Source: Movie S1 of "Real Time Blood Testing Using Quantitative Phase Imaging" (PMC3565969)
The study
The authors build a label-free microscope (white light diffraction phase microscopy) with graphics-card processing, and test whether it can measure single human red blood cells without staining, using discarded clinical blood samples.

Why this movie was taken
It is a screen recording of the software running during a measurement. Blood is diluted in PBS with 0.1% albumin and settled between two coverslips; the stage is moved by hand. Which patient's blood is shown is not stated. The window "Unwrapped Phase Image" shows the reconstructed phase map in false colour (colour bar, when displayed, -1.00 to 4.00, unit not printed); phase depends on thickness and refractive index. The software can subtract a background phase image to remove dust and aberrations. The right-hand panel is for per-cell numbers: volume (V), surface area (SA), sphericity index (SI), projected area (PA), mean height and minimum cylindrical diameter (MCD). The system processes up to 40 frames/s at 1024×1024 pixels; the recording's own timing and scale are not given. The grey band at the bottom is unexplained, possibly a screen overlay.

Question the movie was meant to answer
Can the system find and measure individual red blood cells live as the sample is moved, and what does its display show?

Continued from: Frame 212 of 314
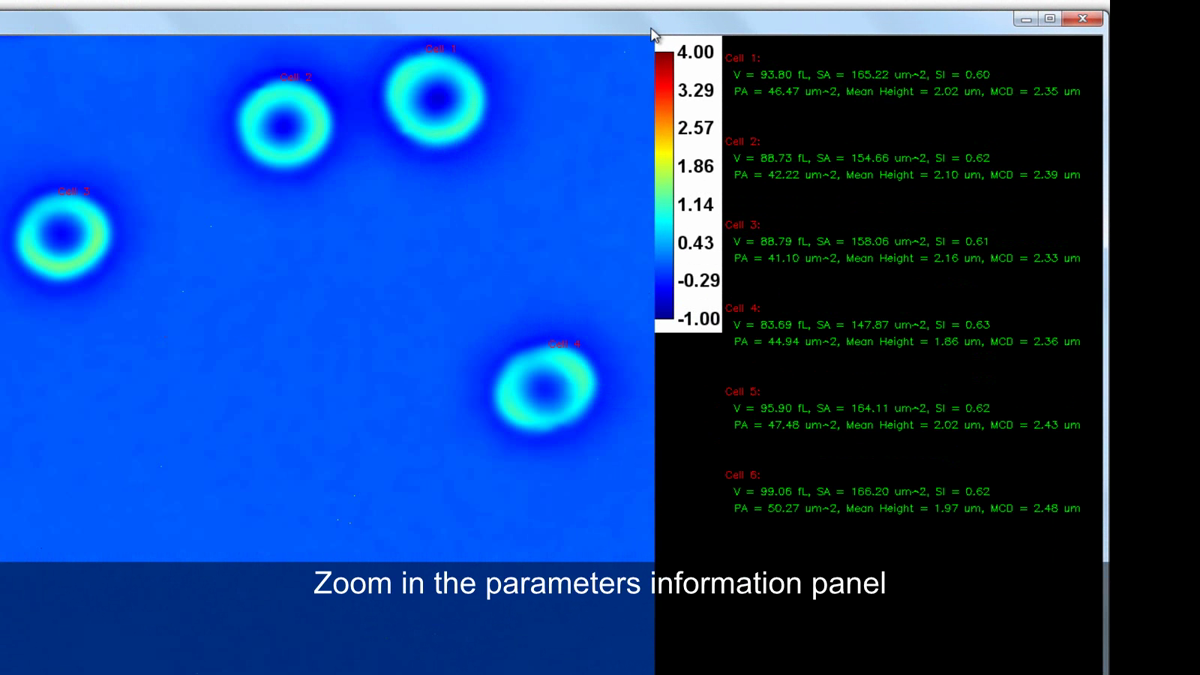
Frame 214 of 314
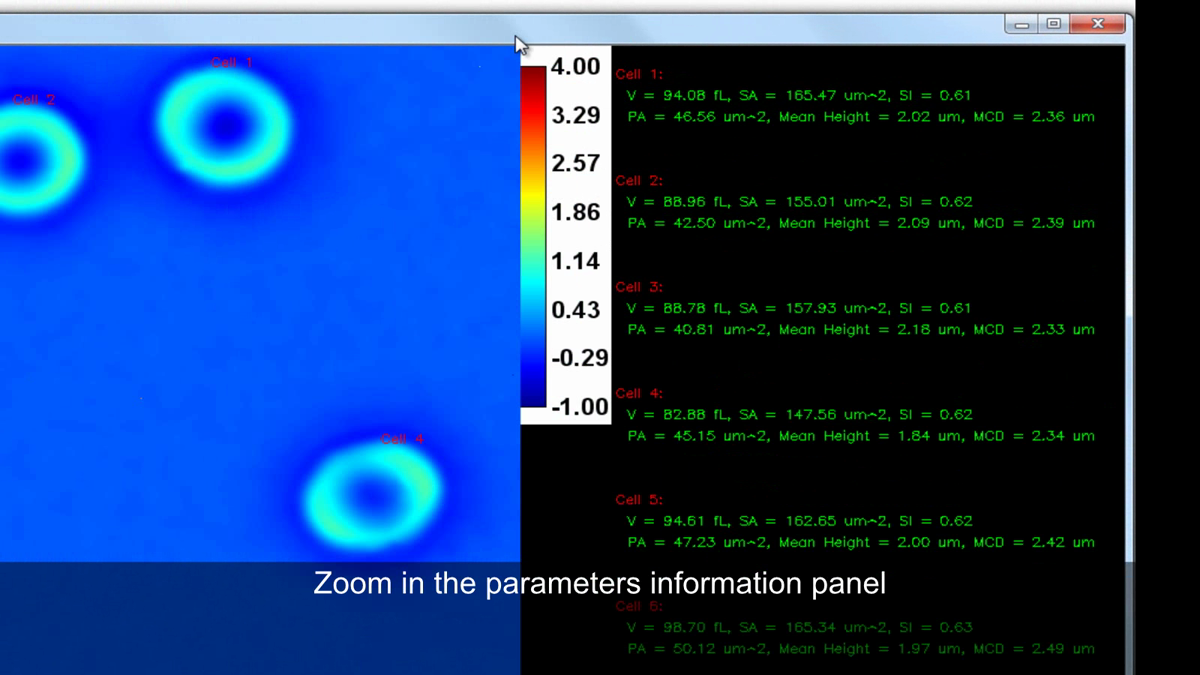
The red cells probably hold their water and membrane steady: the three discs still in view keep their thick rims and thin centres, and the zoom accounts for their apparent growth. The shared volume rise in the last update does not continue. The next one splits the cells, with cells 1 and 2 up 0.3%, cell 3 unchanged, and cells 4 to 6 down 0.4 to 1.3%. Cells bathed in the same saline should not alternate like this osmotically, so that rise was probably scatter too.

Two sources of scatter can be partly separated. Cell 3's projected area falls 0.7% while its mean height rises from 2.16 to 2.18 µm, leaving volume constant, as a tighter outline that trims its thin margin could do. Cell 4 loses 1.0% of volume despite a larger outline, so its measured phase probably changed.

Cells 2 and 3 have swapped volume rank, yet cell 3 remains narrower and taller, so similar volumes can still hide a difference in form or haemoglobin.

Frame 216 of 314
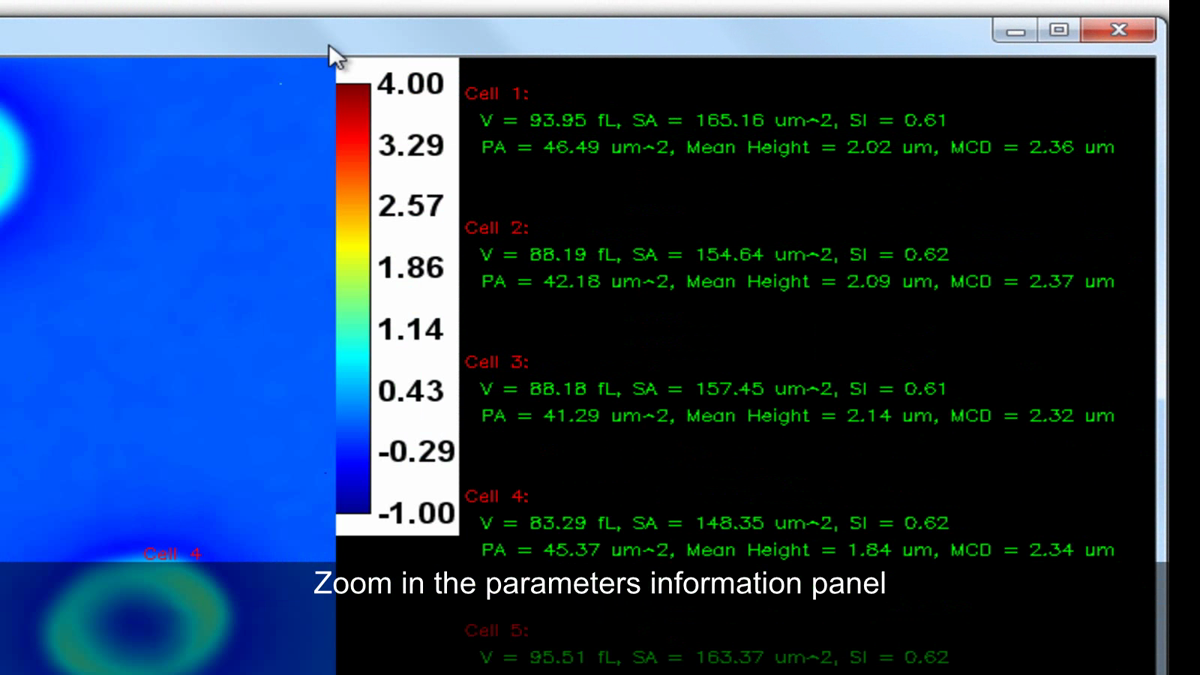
The red cells show no sign of changing water content or membrane. Cell 4 keeps its oval, biconcave form as the recording zooms in, and the five volumes still readable end within 1% of where they began, some up and some down. Cell 4's volume rises 2.0% and then drops 1.5%, tracking its projected area while mean height stays at 1.84 µm, so here the software's outline probably moved, not water.

Cell 3 reverses its earlier shift: its last update adds 1.5% to projected area and lowers mean height from 2.17 to 2.14 µm, with volume almost fixed, as a looser outline taking in thin margin would do. Part of its narrow, tall form therefore depends on the outline, but even now it is narrower and taller than every other cell whose form is listed.

Cells 2 and 3 now match in volume (88.19 and 88.18 fL), yet cell 3 lists 1.8% more membrane area and a smaller MCD, 2.32 against 2.37 µm. More membrane around equal volume should let a cell fold into a narrower cylinder, though uneven phase could mimic that extra area.

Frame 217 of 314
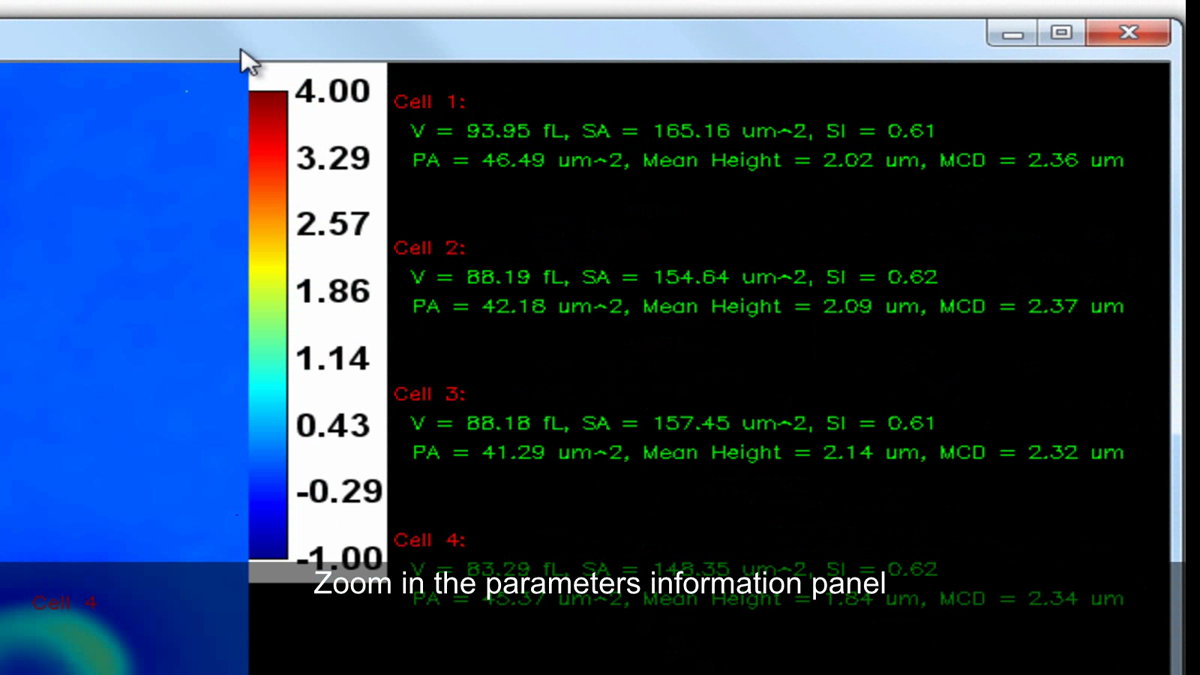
The red cells give no new sign of change here: every value still readable for cells 1 to 4 is identical to the last digit, while the recording only zooms further. Earlier updates scattered by a percent or so, so exact repetition probably means the panel was not refreshed. It is not evidence of steadier cells, nor a second measurement of the membrane difference between cells 2 and 3.

The repeated list does show how large the membrane reserve is. By calculation, cells 1 to 4 list about 61 to 65% more area than spheres of equal volume would need. That slack is what lets a disc fold without stretching its bilayer. The sphericity index is this same comparison inverted, and the listed values match it, so I was wrong to treat steady sphericity as evidence against swelling separate from volume and area.

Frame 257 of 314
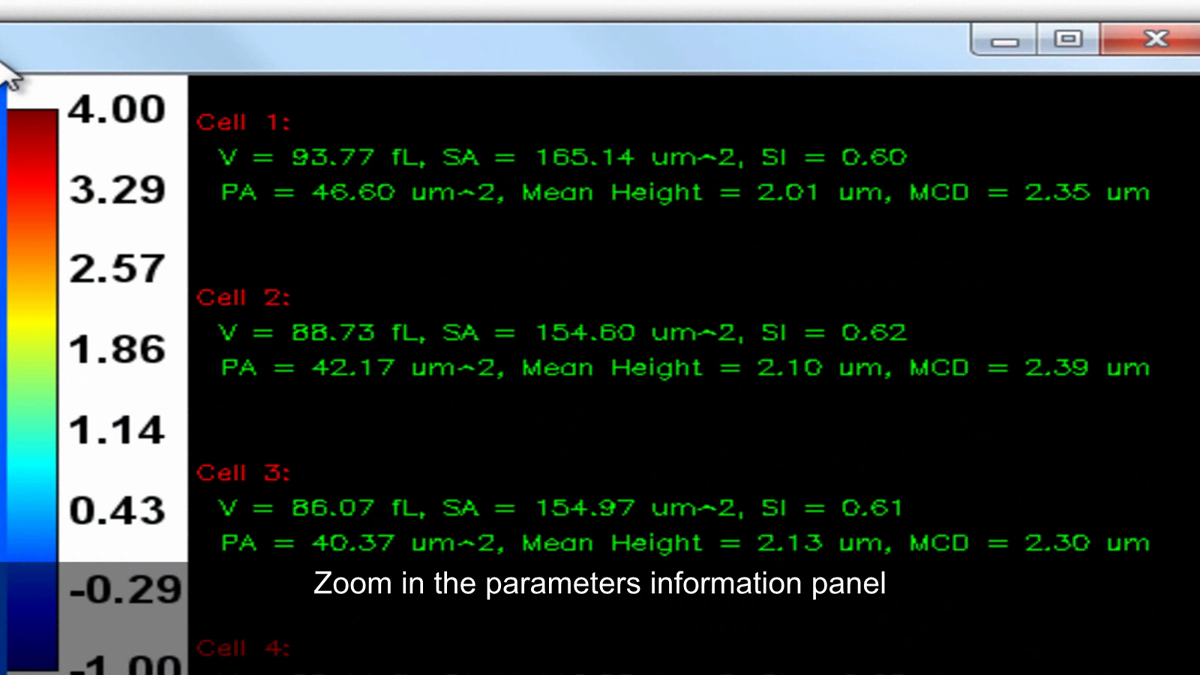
The red cells are probably holding steady, and repeated readings now show which individual traits rise above the noise. The discs are out of the magnified view, so only the listed values of cells 1 to 3 can speak for them. Their volumes do not dip once but waver again and again, often together, with a spread of about 1.2% per cell and excursions of 2 to 4% between successive lists. Listed membrane area falls and recovers almost in step with volume, which brief water exchange through a nearly inextensible membrane should not cause; a shared focus or background fluctuation is likelier. Cell 3 ends 2.4% lower in volume, but 1.6% lower in area, so this is poor evidence of dehydration.

Cell 3 stays taller and narrower than cell 2 throughout. Across these readings it averages about 2% less volume and 0.7% more area, a smaller area gap than my single 1.8% reading. Its MCD is always lower, 2.28–2.32 against 2.35–2.41 µm, consistent with slightly more membrane reserve per volume, unless uneven phase biases that cell persistently.

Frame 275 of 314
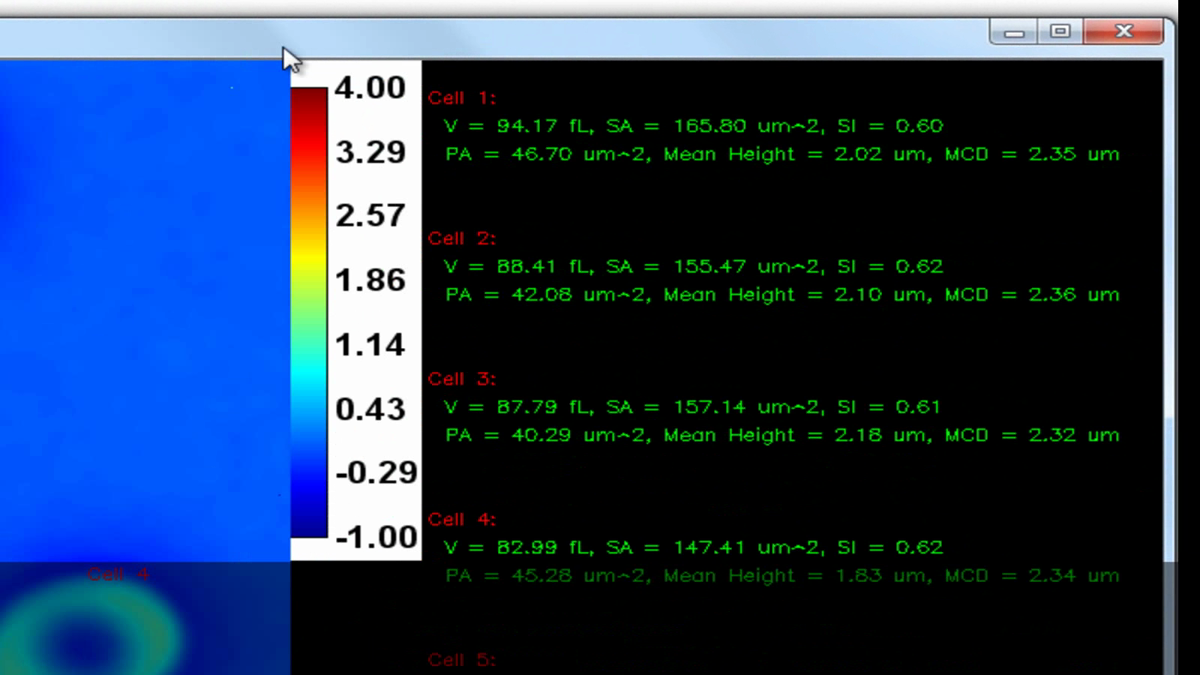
The red cells probably hold steady in volume and membrane. Cell 4 returns to view as the recording zooms out, still a ring around a thin centre. Cells 1 to 3 twice rise together in a single update, by 2 to 3% and later by 1.5 to 2.5% in volume, and fall back each time. Only cell 3 ends appreciably higher, by 2.0%, and its listed area rises 1.4% as well, so a shared phase fluctuation is likelier than swelling.

Cell 3 stays below cell 2 in volume, by about 2% on average, and in MCD (2.29–2.32 against 2.33–2.41 µm). The area gap I credited is less secure: it briefly vanishes, so cell 3's apparent reserve comes mostly from less volume.

Cell 4's broad, low form does last, at 1.83 µm over 45.28 µm², almost exactly as listed long before. Though wider than cell 2, it has a similar MCD, 2.34 against 2.36 µm, because its smaller volume comes with less membrane: resting width does not set the narrowest passage.

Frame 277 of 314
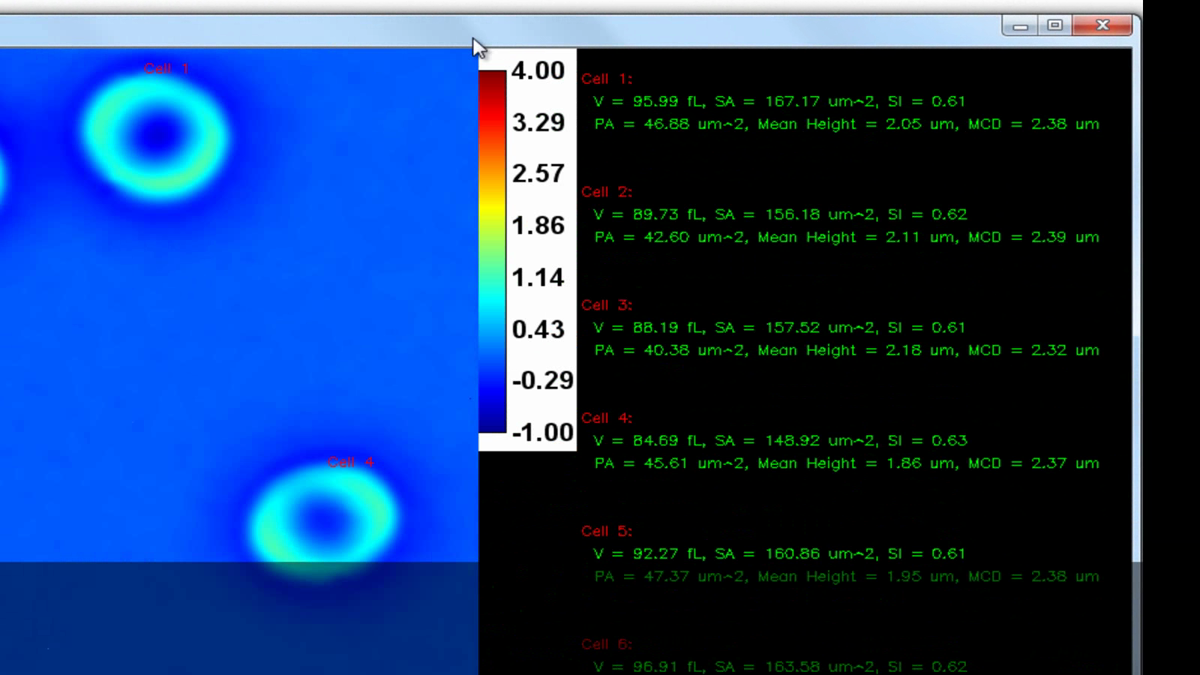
The red cells probably still hold their water and membrane: cell 1 comes back into view as the recording zooms out, and it and cell 4 keep their thick rims and thin centres. Cells 1 to 4 first repeat their values exactly, so the list was not refreshed. In the single update that follows, cells 1 to 5 all gain 0.5 to 2.1% in volume, but their listed areas rise as well, by 0.2 to 1.0%, which water entry alone should not produce. The gain in cells 1 and 4 comes mostly from mean height, pointing to a phase fluctuation, whereas cell 2's comes mostly from a larger outline.

Membrane area separates cells 1 and 5 better than volume does. In both readings here, cell 1 lists 3 to 4% more volume, an order that has flipped before, but also almost 4% more membrane area, as in the other lists I have read since refocusing settled, although cell 5 lies slightly wider. With extra membrane accompanying its extra volume, cell 1's MCD is no larger than cell 5's.

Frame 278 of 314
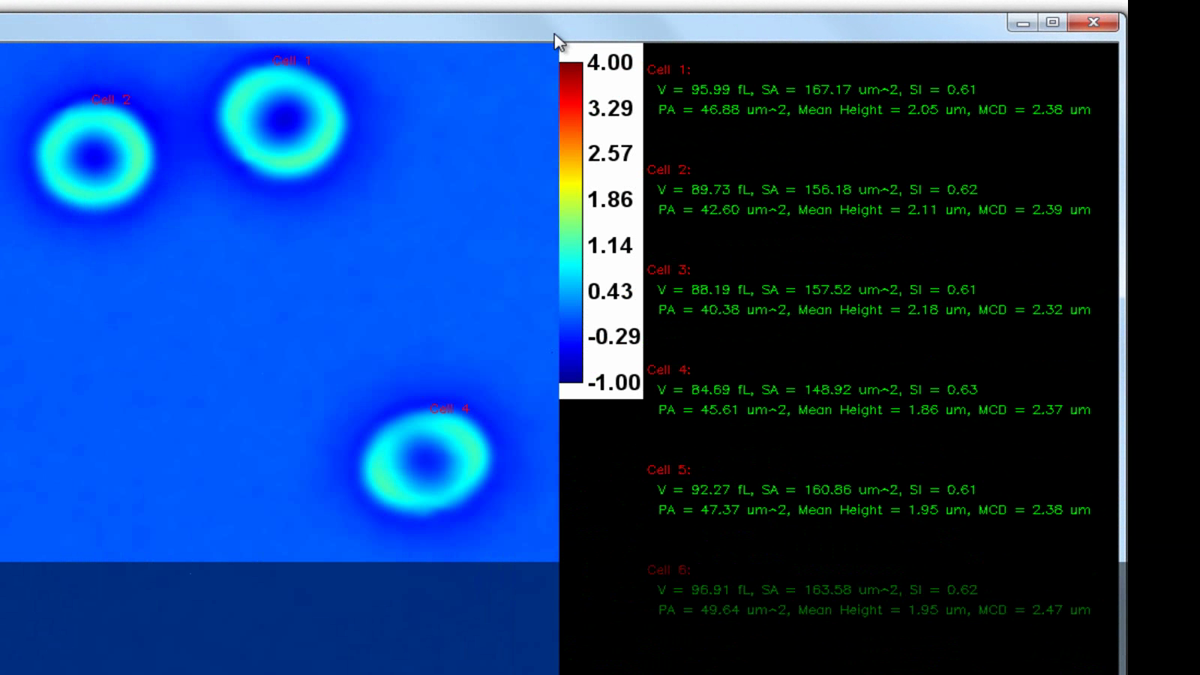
The red cells show no new change: every value readable in both frames is identical, so the list was probably not refreshed and this is not a second measurement. Cell 2 only re-enters the view as the recording zooms out, still a biconcave disc and visibly narrower than cell 1, in line with its smaller listed area.

Cell 6's full entry is now readable, and it shows how membrane and volume together set deformability. It lists 1% more volume than cell 1 (96.91 against 95.99 fL) but 2% less membrane area, so by calculation its excess over a sphere is about 60%, against 65%. Its MCD is accordingly larger, 2.47 against 2.38 µm: less slack membrane around similar contents should need a wider passage. The volume gap is within the usual scatter, so cell 6 is not clearly the largest by volume here, although it lists the widest outline. The gap in excess area and MCD is firmer, since earlier full lists show the same order, before and after refocusing.

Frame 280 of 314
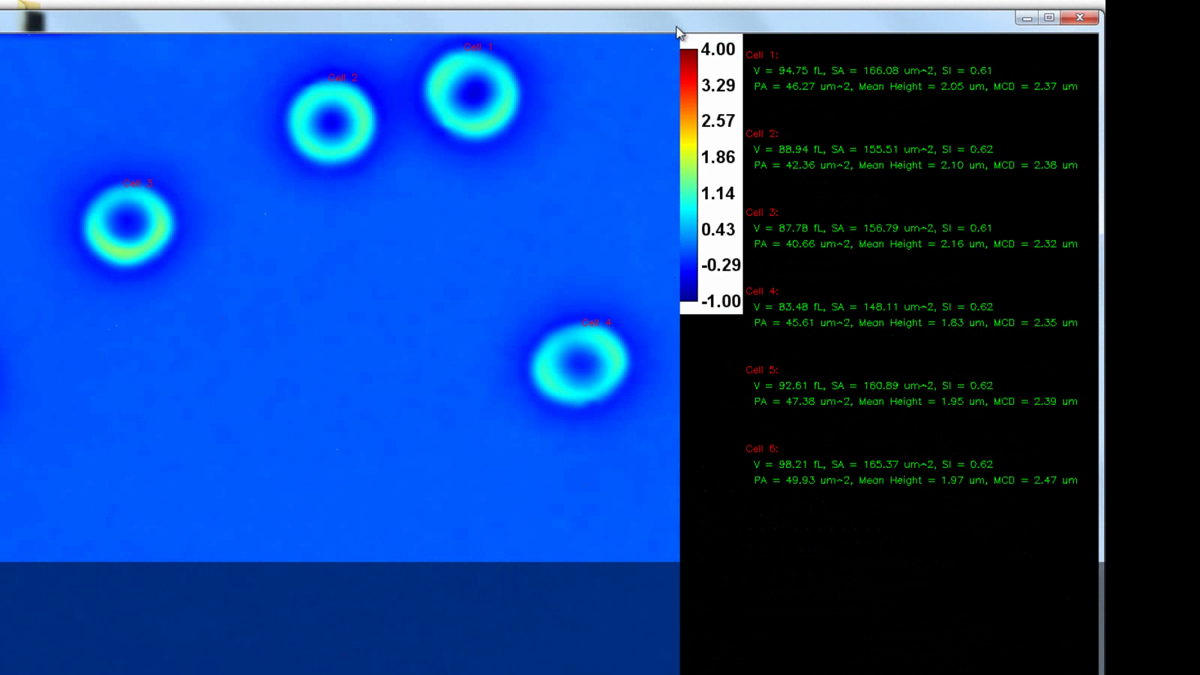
The red cells probably hold their water and membrane, and the fresh readings now strengthen one difference in deformability. Over two refreshed lists, cells 1 to 4 end 0.5 to 1.4% lower in volume while cells 5 and 6 end 0.4 and 1.3% higher; cells sharing one saline should not diverge osmotically, and cell 6's listed area rises 1.1% too.

Cell 6 lists more volume than cell 1 each time, now 98.21 against 94.75 fL, yet slightly less membrane area. By calculation its excess over a sphere stays near 61%, against about 65%, and its MCD is about 0.1 µm larger. This supports less slack membrane in cell 6, though shared phase bias remains possible.

Cell 3 returns to view as the recording zooms out, still biconcave, narrow and with its lopsided rim. Its thick side has turned by roughly 15° since it was last seen, while cells 1 and 2 show no comparable turn. An asymmetry that turns with the cell is unlikely to come from fixed optics, so it is probably a real trait of this cell, perhaps uneven thickness or tilt, and the disc is not firmly bonded to the glass.

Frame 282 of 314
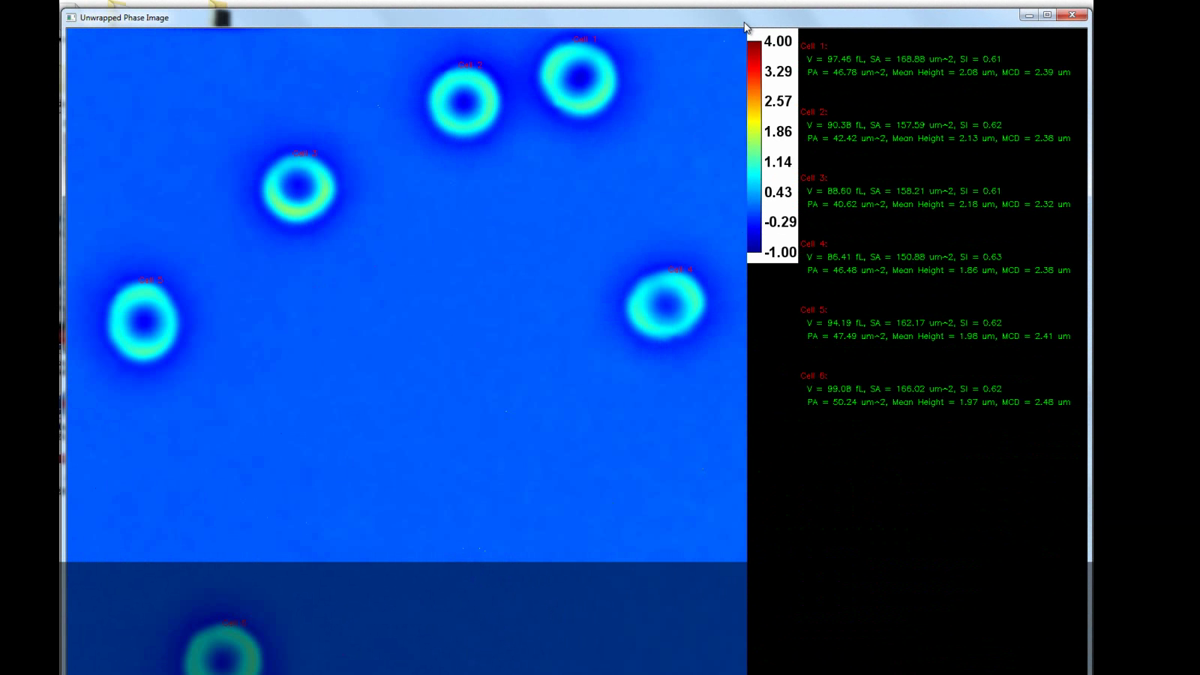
The red cells probably hold their water and membrane: the single refreshed list raises all six volumes, by 0.9 to 3.5%, but their areas rise too, by 0.4 to 1.9%. Osmotic swelling would mainly consume the membrane reserve rather than add area. Cells 2 and 3 gain height with almost unchanged projected area, pointing to a phase fluctuation; cell 4's outline also grows.

The slack difference survives this shared rise. By calculation, cell 6 still has about 60% more area than an equal-volume sphere needs, against 65% in cell 1, and its MCD is 2.48 against 2.39 µm.

Cells 5 and 6 come back into view as the recording zooms out, both still biconcave, with cell 6 only partly visible. Cell 5 is slightly oval, but its long axis runs nearly across cell 4's. A common flow or image distortion would elongate both the same way, so these outlines are probably individual traits, perhaps including local adhesion.

